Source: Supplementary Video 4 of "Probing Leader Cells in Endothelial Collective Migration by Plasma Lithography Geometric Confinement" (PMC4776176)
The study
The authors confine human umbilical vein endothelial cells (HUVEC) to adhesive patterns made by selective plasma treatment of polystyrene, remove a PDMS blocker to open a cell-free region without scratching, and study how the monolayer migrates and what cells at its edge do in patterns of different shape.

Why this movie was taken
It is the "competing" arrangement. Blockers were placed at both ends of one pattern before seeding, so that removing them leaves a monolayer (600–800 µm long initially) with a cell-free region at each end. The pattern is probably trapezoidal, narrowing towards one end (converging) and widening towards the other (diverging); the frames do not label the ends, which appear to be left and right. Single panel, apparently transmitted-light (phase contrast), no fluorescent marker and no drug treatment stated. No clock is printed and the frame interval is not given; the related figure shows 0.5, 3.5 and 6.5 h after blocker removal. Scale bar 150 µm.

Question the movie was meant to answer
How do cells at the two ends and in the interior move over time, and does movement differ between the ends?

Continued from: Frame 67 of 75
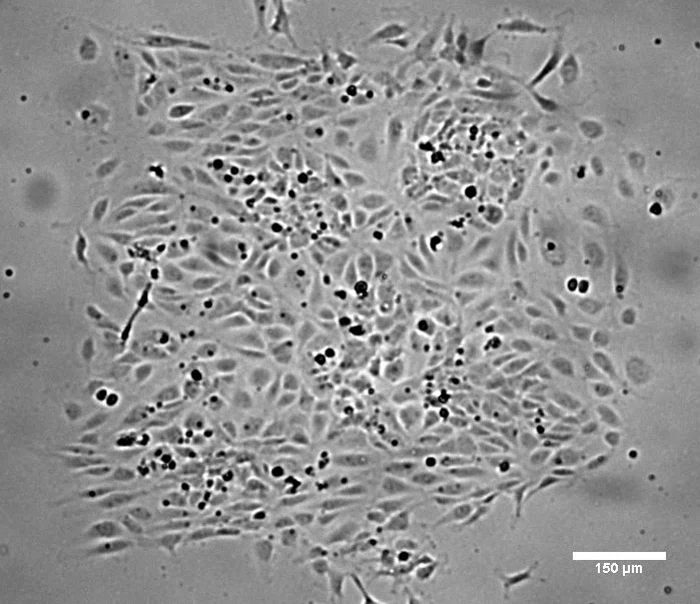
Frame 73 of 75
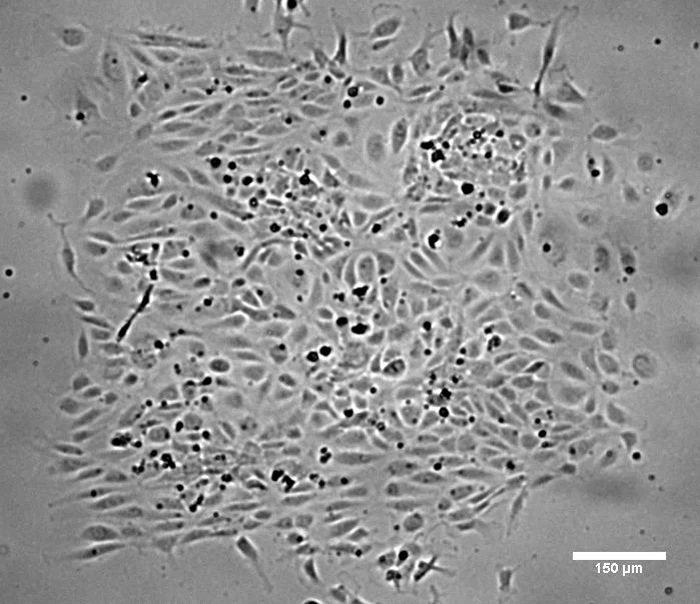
The daughters of both edge divisions respread almost at once, and the sheet goes on stretching toward both ends. The paired daughters behind the right margin pale and flatten within a frame or two, and those near the left margin follow. They then become hard to tell from their neighbours, consistent with rapid readhesion after mitosis.

Lower-left spindles gain up to about 25 µm and a lone left scout lengthens, extending a thin process along the margin, while some mid-margin cells barely move. Right cells gain about 6–25 µm, most near the lower corner, so neither end clearly wins. Individual central debris stays within about 10 µm, but on average cells 60–150 µm behind the margins drift outward, by about 6 µm on the left and 3 µm on the right.

At the lower border, two cells elongate away from the sheet, again showing leaky confinement. Beyond the upper right, one spindle stretches thin while its neighbour spreads broadly, so the earlier contraction has partly relaxed. In the dense centre, a polygonal cell becomes an oval with a phase-bright rim and dark bars inside, possibly condensed chromatin in mitosis, but it has not cleaved.

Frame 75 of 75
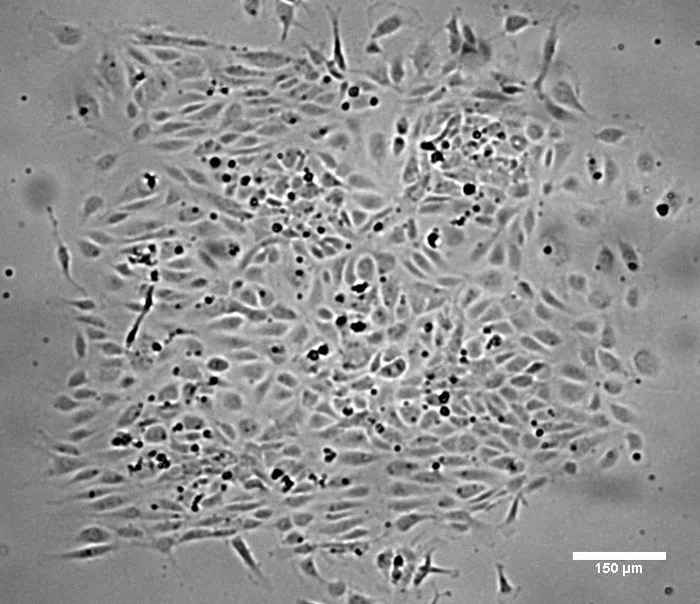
The sheet ends the movie still stretching toward both ends, with another division thickening its interior. In the upper interior, an oval cell beside a flat, well-spread neighbour holds its shape until the last frame, then becomes two dark, rounded daughters lined up along its long axis, as if that axis set the spindle's orientation. The phase-bright oval in the dense centre keeps its two dark bars but has still not cleaved, so its mitosis remains unproven.

Most marginal cells gain only up to about 10 µm at either end. The lone left scout lengthens again, drawing its thin process along the margin without followers. On the flanks, a lower-right stray narrows and then becomes triangular, while a spindle near that corner shortens.

Central debris barely moves. From about 600 µm, the sheet now spans roughly 920 µm between its margins and almost 1,000 µm including outer cells, so both ends have advanced with no clear winner. Marginal migration and spreading probably drove this, with the interior stretching in proportion to its distance from the centre. Division added cells, but no sustained leader-and-follower train appeared.

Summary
Confluent HUVEC are normally held by their neighbours. Freed on two sides, this sheet stretched toward both ends, probably through marginal actin-driven migration, cell spreading and partial junctional transmission. No clock is shown, so times are frames. In frames 1–19 the sheet loosened and barely advanced. By frame 24 one right-hand spindle was well ahead, but the right margin as a whole was not. From frames 24–32 both ends moved at similar rates; after about frame 48 the left front edged slightly ahead, with lower-left cells aligned along their travel. By frame 75 the sheet had grown from about 600 to 920 µm between margins, or almost 1,000 µm with outer cells, becoming looser toward both margins. Interior cells mostly kept their neighbours while drifting toward the nearer end. At least a dozen cells divided from frame 37 to frame 75, at the margins and lower border as well as inside, adding cells without explaining the early advance. On the flanks, cells attached, contracted and respread, so confinement was leaky. No sustained leader with followers emerged; scouts stopped or stayed alone.

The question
The movie answers this partly. Both ends advanced by roughly 125–180 µm (frames 1 and 75), with no clear winner. The manner differed more than the distance: the left stayed more cohesive, while the right spread as separated cells. Interior movement was graded. Cells near the original margins drifted outward about 70–80 µm, those 60–150 µm inside about 50 µm on the left and 40 µm on the right, and the centre hardly at all. This drift began at both ends around frames 13–24 and then kept a similar pace, so the sheet extended about its middle rather than being claimed by one end. The drift alone cannot tell junctional pull from cells migrating into vacated space. The left is probably the diverging end, but unlabelled ends, unequal starting density, leaky flanks and a single sheet prevent attributing differences to geometry.

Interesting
1. A patch of small, crowded cells near the upper right border stays compact while the cells around it loosen (frames 24–75). It could be a jammed or multilayered region that resists stretching. The persistence is fairly sure, the cause is not, and debris obscures it. Confocal imaging of nuclei and VE-cadherin, with a viability dye, would test this.

2. Lower-left cells become parallel spindles pointing outward (frames 40–75). Alignment with the stretching axis also rises along the rest of the lower border and at the upper left, but not at the middle and upper right margin. Border guidance or local density may set this order. The alignment is clear, the cause is a guess. Varying seeding density and swapping the wide and narrow ends would separate them.

3. The daughters in the upper interior at frame 75 lie across the sheet's stretching axis, along their mother's long axis. Local cell shape may outweigh tissue stretch in orienting the spindle, as reported for stretched Xenopus tissue (PMC6381790). One event is weak evidence. Imaging labelled chromatin and junctions across many divisions would test it.

